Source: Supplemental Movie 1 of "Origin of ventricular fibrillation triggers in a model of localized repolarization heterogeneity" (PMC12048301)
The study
The authors perfuse isolated pig right ventricles and infuse pinacidil (20 µM, opens ATP-sensitive potassium channels) into one distal branch of the right coronary artery. This shortens action potentials in a patch of about 1–2 cm² surrounded by normal tissue. They record optically for long periods to catch spontaneous ventricular fibrillation (VF).

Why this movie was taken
It covers one spontaneous VF onset (VF2) in right ventricle no. 3. It is a phase map computed from optical action potentials on the epicardial side, with contraction uncoupled. Colour codes phase of the electrical cycle; in the paper's phase maps blue marks where activation originates. The magenta line appears to outline the analysed area; the thin black lines are not explained. The pinacidil patch is not marked in the frames. The printed clock runs from 7.000 to 9.997 s, with 1 ms per count; many frames are repeats. There is no scale bar. Continuous illumination lowers the signal over time, so noise is expected.

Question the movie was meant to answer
Where does electrical activity arise, and how does it spread over the tissue, around the onset of VF?

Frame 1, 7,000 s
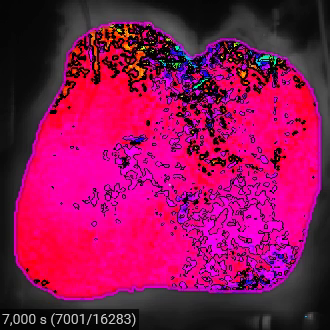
The filmed tissue is an isolated pig right ventricle, a sheet of cardiomyocytes joined by gap junctions and kept alive by coronary perfusion, with contraction uncoupled so that optical signals report voltage. Normally, sodium current depolarizes each cell and its neighbours in turn, calcium current holds the plateau, and potassium currents restore rest; the long refractory period keeps a wave from re-entering tissue it has just excited. Pinacidil opens ATP-sensitive potassium channels in one coronary territory, so those cells repolarize and probably recover early beside neighbours that are still depolarized. Such a border could drive current into recovered cells or let a wave turn back; the movie asks where the activity that starts VF arises.

For now most of the myocardium is electrically in step: a narrow range of phases fills the sheet, with no coherent wavefront or rotating wave. This fits a shared interval between activations, probably late recovery or rest, though one phase frame cannot settle which. Scattered cells in one half, away from the notched margin, sit at slightly different phases, some near the activation phase. They form fragments rather than a front, so low-signal noise is likely, although uneven repolarization is possible. The jumbled phases along the notched margin are equally doubtful, and neither region can be assigned to the pinacidil patch.

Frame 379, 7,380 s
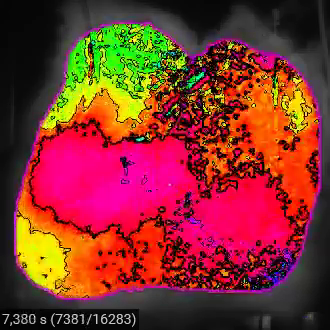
The myocardium completes one activation and repolarizes very unevenly. Activation phase first appears in the half that held scattered off-phase cells, on the side away from the notch, and sweeps across the sheet to the opposite edge within about 125 ms, as expected for gap-junction conduction. It may start there or break through from deeper layers. Those off-phase cells were therefore perhaps not all noise, as I first leaned.

Recovery does not follow that order. A central band extending toward the far edge, activated after the origin, reaches late-recovery phase by about 7.25–7.32 s; the origin reaches it only near 7.38 s. Cells in this band thus have much shorter action potentials, probably because open ATP-sensitive potassium channels hasten repolarization, making it the best candidate for the pinacidil patch. At its border, recovered cells now adjoin cells at earlier phases, a gradient that could drive current inward. No second activation or re-entry has appeared yet.

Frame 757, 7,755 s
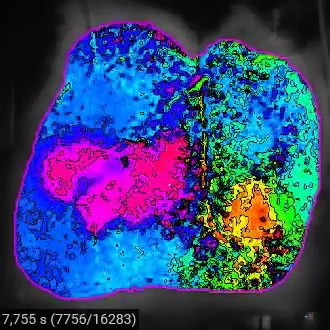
The ventricle first recovers fully, then fires a second beat from the same half as before. By about 7.50 s nearly all cells share late-recovery phase; by 7.550 s an activated patch appears away from the notch and spreads to the opposite edge before 7.695 s. Every region activates about 500 ms after its previous activation and in the same order. This favours a steady repeating source, such as a paced site, a focus or a fixed deep breakthrough, over re-entry.

The central band again cuts its action potentials short. It recovers first as two patches, one from about 7.695 s and one nearer the outer margin from about 7.73 s, while the earlier-activated origin is only mid-repolarization and flanking cells remain near early phases. This repeat strengthens the band as the pinacidil territory. However, its border passes back through activation phase rather than through intermediate phases, so recovery may be less complete than the map implies.

Depolarized neighbours could now drive current into these cells. The activation-phase spot between the two recovered patches narrows as they grow together, so it is probably the last strip to repolarize rather than early re-excitation.

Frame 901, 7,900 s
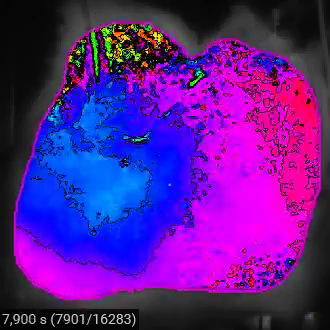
The ventricle now fires an early beat from a new site: the band half, opposite the earlier origin. By 7.850 s the band and its flanks are in late-recovery phase. The first activation appears at about 7.855 s just inside the band's border on the side facing the lobe beside the notch. It becomes a broad patch reaching across that border within about 10 ms, covers most of the band by 7.875 s, and has spread toward the middle and far corner by 7.900 s. So wide a start favours breakthrough from deeper layers or a focus just beneath. The earlier origin has not reactivated and cells along that side are still recovering, so takeover by the earlier focus is unlikely.

The site fits a border-zone trigger. Action potentials lengthen steadily from about 100 ms inside the band to well over 200 ms in the lobe, and the lobe's cells are still mid-cycle at 7.850 s, probably depolarized and refractory. Current from them into early-recovered band cells could have triggered the beat, although the map does not show current flow, and their refractoriness could delay or block the wave there. Re-entry through deeper layers remains possible. No rotation or wavebreak is established yet.

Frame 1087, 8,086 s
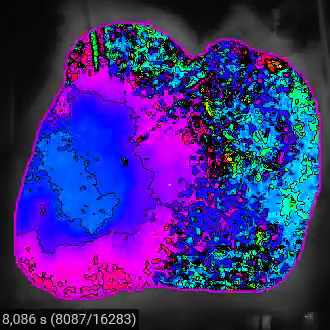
The early beat excites the whole ventricle, and the short-action-potential band then fires again before the rest recovers. By about 7.945 s the wave has reached the far edge and entered the notched lobe. The lobe activates only near 7.93 s, after its cells recover and some 60 ms after the neighbouring flank, so refractoriness delayed the wave there without blocking it.

Recovery is steeply uneven. Two patches in the band reach late-recovery phase by 7.960 s and merge by 7.995 s, supporting this as the pinacidil territory, while the other half stays in early, increasingly jumbled phases, probably a slow plateau that noise fragments. From about 8.03 s a new activation grows at the band's outer end, about 170 ms after the previous onset. By 8.086 s it has swept through much of the band, growing toward the lobe as cells there recover.

The second beat therefore uses the same short-action-potential territory but a different part of its border. It starts where recovered band cells meet the tissue margin and flank cells that are still in early phases. Current from those depolarized neighbours could have triggered it; a deeper breakthrough, or a wave returning unseen near the margin, could also explain it. Unrecovered tissue may now block it, but no rotation is visible yet.

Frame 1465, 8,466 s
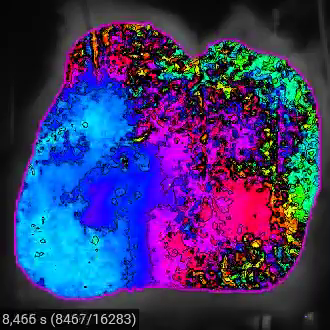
The ventricle is now in a fast rhythm with two speeds: the short-action-potential band cycles roughly twice as fast as the tissue around it. After the second early beat the band repolarizes in patches by about 8.15 s, then is re-excited from its outer end at about 8.19 s. That wave crosses to the band's inner end by about 8.27 s. From then on the band's phase swings every 70–80 ms, while its flanks activate at about 8.09, 8.25 and 8.40 s, some 150–160 ms apart, and the far half at about 8.14 and 8.32 s. Long-action-potential cells probably recover too slowly to accept every band wave, so about every second one escapes.

Early recovery, probably from open ATP-sensitive potassium channels, would let the band sustain such short cycles. The swings are partial and do not run through all phases, so some could be incomplete or passive responses, yet their orderly spread argues against noise.

Waves already overlap: the band and its flank begin new beats near 8.20 and 8.37 s while the far outer edge is still activating from the previous one. Within the band the waves become broken after about 8.30 s, which hints at local wavebreak, but no full rotation is resolved. This is consistent with the start of VF, although each escaping wave still crosses the rest of the sheet.

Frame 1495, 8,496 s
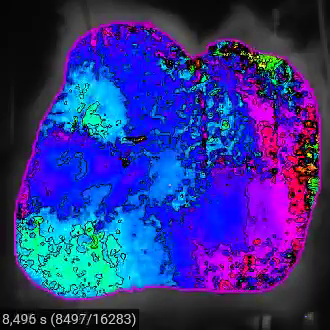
The ventricle spreads this beat by more than the visible surface front, suggesting deeper or transmural conduction. As the front leaves the band's half, cells in the far half below the notched margin reach activation phase as a separate island by about 8.476 s, while late-recovery tissue still separates the two. By 8.485 s the intervening cells activate and the two waves merge, then the notched lobe follows. A breakthrough of the same beat from deeper layers is most likely; a second focus is possible. Low signal blurs the island's margins, but its steady growth argues against noise. The far outer edge is still recovering.

Cells in the central band slip back from early phases toward activation phase and then forward again, while flanking cells advance. This continues the band's own fast cycle, now about 55–65 ms in its outer and middle parts: short action potentials repolarize early and the cells are probably re-excited before they fully recover. Patches of the band do so at different moments, so it no longer acts as a single source. No rotation is visible.

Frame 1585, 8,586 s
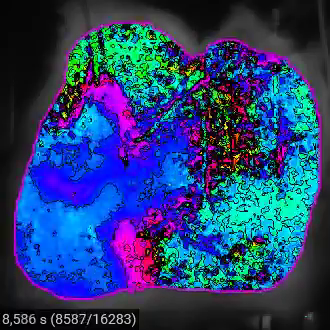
The ventricle starts another wave from the band's territory before the previous one has finished. While cells at the far outer edge are still activating, until about 8.54 s, activation moves outward from the band's border into both flanks as they recover. The flank on the band's lower side passes through late recovery and is activated by about 8.57 s, its band-facing cells before the tissue margin; the upper flank follows more slowly behind a curved front. This outward spread shows that at least part of the band's fast cycling reaches its neighbours as real excitation.

Against the far half, still mid-repolarization, the front hardly advances between 8.571 and 8.586 s, suggesting slow conduction or local block where cells remain refractory. Steep gradients there could favour wavebreak, but no rotation is resolved, and the fragmented phases below the notch may be low-signal noise. Waves have overlapped since about 8.20 s; now the fronts leaving the band are also more curved and uneven, consistent with developing VF. A focus, deeper breakthrough or re-entry at the band's border could each supply the new wave.

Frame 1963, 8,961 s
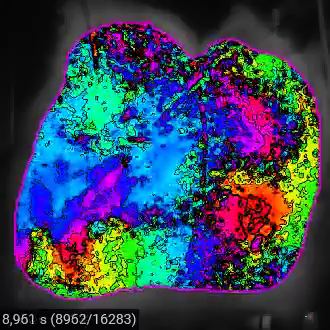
The ventricle has moved into faster, fragmenting activity, consistent with early VF. The band's lower flank now activates about every 140 ms (near 8.71 and 8.85 s), and the far half more slowly, about every 155–165 ms (near 8.67 and 8.835 s). The front I called possibly blocked at 8.586 s was only delayed: cells below the notch activate by 8.646 s, and the rest follow as they recover.

At 8.836 s an activated island in the lower far half sits among later-recovery cells, again suggesting deeper breakthrough. By 8.961 s the far half and lower flank each hold separate patches of recovery, probably because shorter beats leave cells unevenly recovered.

The band keeps cycling about every 60–70 ms in its outer and middle parts, roughly twice per flank beat, so it remains the fastest tissue and the likely driver. Around its lower border, cells at 8.961 s show nearly every phase in sequence, as around a wavebreak. Between about 8.72 and 8.86 s activation also passes in turn from the upper flank to the band's outer end and along the lower flank, about half a circuit of the band. The loop does not visibly close, so re-entry at the border stays plausible but unproven.

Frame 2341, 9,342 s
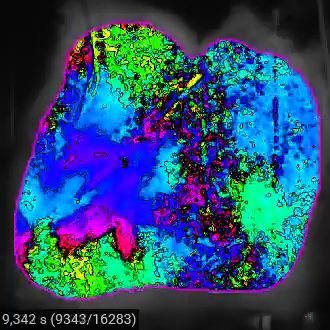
The ventricle settles into a faster, more regular rhythm than I implied with "fragmenting". The lower flank returns to nearly the same state about every 125 ms (9.092, 9.217 and 9.342 s closely match), and the far half shortens toward the same interval. Shorter action potentials probably let cells accept beats this early, and such regularity suggests one or a few stable drivers.

Each cycle, activation emerges at the band's lower border into the recovering flank, then travels along the lower margin toward the middle. In the far half, separate fronts run to the outer edge at 9.152 and 9.277 s. Between these regions the cells show jumbled phases, from broken conduction or weak signal.

The upper flank is slower, about 140–145 ms, so its delay behind the lower flank grows from about 40 ms to 65 ms over three beats. A single wave circling the band would keep that delay fixed, so a fast source that the two flanks follow with different delays fits better; no full turn is resolved. The band's outer and middle cells swing about every 60 ms, about twice per lower-flank beat. Its swings are small in phase, probably because cells there are re-excited before full repolarization, although phase processing may shrink them.

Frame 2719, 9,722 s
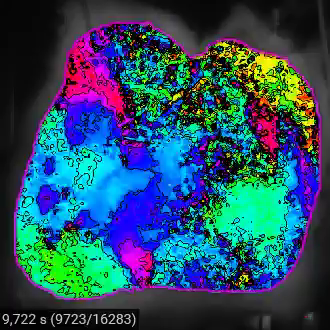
The ventricle keeps its repeating rhythm, but the beats now arrive slightly later and the pathway is changing, so the pattern is less stable than my last note implied. Through 9.467 s the lower flank's front still forms along the band's border at the expected time; its intervals then stretch from 125 to about 130 ms. At 9.592 and 9.722 s that flank is still mid-recovery, and the only front nearby is a narrow one near the lower margin. The upper flank and far half lag too, at about 140 ms: at 9.657 s far-half cells are only just activating, where a cycle earlier the front had already moved outward.

The band does not slow with them. Its outer and middle cells still swing about every 60 ms, now with somewhat larger excursions into later phases and in separate islands. The delay therefore more likely lies in how its waves escape and conduct outward than in the fast source itself.

The far-half patch activates almost together, favouring deeper breakthrough. At 9.722 s a curved front enters the upper lobe while the lower flank recovers, preserving their offset. Re-entry remains plausible, but no full turn is resolved.

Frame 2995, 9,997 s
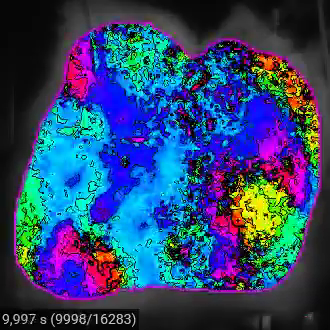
The ventricle stays in fast, multi-front activity consistent with VF. The slowing I noted was transient: the lower far half activates near 9.78 and 9.90 s and is recovering for another beat at 9.997 s, with both fronts running outward as before. The lower flank, upper flank and lower far half now all repeat about every 115–125 ms. The upper flank activates at 9.955 s and the lower flank begins about 40 ms later; the front in the upper lobe at 9.997 s is that same upper wave travelling onward. Their offset has thus shrunk only slightly, and they are not in step.

A front also crosses the upper far half toward its outer edge between 9.952 and 9.997 s, out of step with the tissue below. Where these regions meet near that edge, cells span most phases, a possible wavebreak, but no full turn is visible.

The band still swings about every 60 ms, about twice the rate of its surroundings, and new fronts keep appearing along its borders. The movie therefore supports the probable pinacidil territory and its border as the source of the early triggers and as the fastest tissue during VF onset. It leaves focus, deep breakthrough and re-entry unresolved.

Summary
Pig right-ventricular myocytes pass excitation through gap junctions, and refractoriness normally stops tissue from being re-excited too soon. Local pinacidil probably shortens action potentials in its territory by opening ATP-sensitive potassium channels, so early-recovered cells lie beside depolarized ones. At 7.000 s most of the ventricle shared one phase. Two matching beats 500 ms apart, near 7.05 and 7.55 s, arose in the half away from the notch and crossed the sheet. A central band in the opposite half recovered early both times, making it the likely pinacidil territory. At about 7.855 s an early beat arose just inside the band's border, facing the long-action-potential lobe, and excited the whole ventricle. Another began at the band's outer end near 8.03 s. From about 8.19 s the band cycled every 60–80 ms in its outer and middle parts, about twice as fast as its surroundings, and waves overlapped from about 8.20 s. The flanks shortened from about 150–160 ms to 115–125 ms by the end, with several fronts, consistent with VF.

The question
The movie answers partly. The ordinary beats appear first in the half away from the notch, whereas the early beats preceding VF appear first in the short-action-potential band, near its border: on the lobe side at about 7.855 s and at the outer end at about 8.03 s. They spread from there into the other half as its cells recover. Afterwards the band stays the fastest tissue, about every second swing accompanies a flank beat, and fronts repeatedly emerge along its borders. The early sites are fairly clear. The band's identity as the pinacidil patch is inferred, since the patch is unmarked; the same territory also recovers early and cycles fast in a second VF onset of this ventricle. The authors' legend describes repeated breakthroughs at the border zone and transitions to rotors there. This map agrees with the border-zone origin, but focus, deep breakthrough and re-entry cannot be separated from the surface phases, and no lasting full turn is resolved.

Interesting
1. Activated islands appear in the far half ahead of the arriving surface front (8.476 s) or among later-recovery cells (8.836 s). They could be transmural breakthroughs or second foci. Confidence is moderate. Simultaneous endocardial and epicardial mapping, or plunge electrodes, would separate these.

2. The upper flank's delay behind the lower one grows from about 40 to 65 ms between 9.0 and 9.3 s. A stable wave circling the band would keep it fixed, so separate conduction delays from a fast source fit better. Confidence is moderate for the changing delay and low for the cause. Phase-singularity tracking in the raw voltage signals, or a line of ablation across a proposed circuit, could test it.

3. The band swings about every 60 ms while neighbouring tissue cycles about every 115–150 ms, without passing through all phases. Its cells may be re-excited before full repolarization, with about every second wave escaping, or part of the swing may be passive or an effect of phase processing. Confidence is moderate for the faster rate and low for the cause. Raw optical traces with microelectrode recordings, and glibenclamide to block the channels, would help.

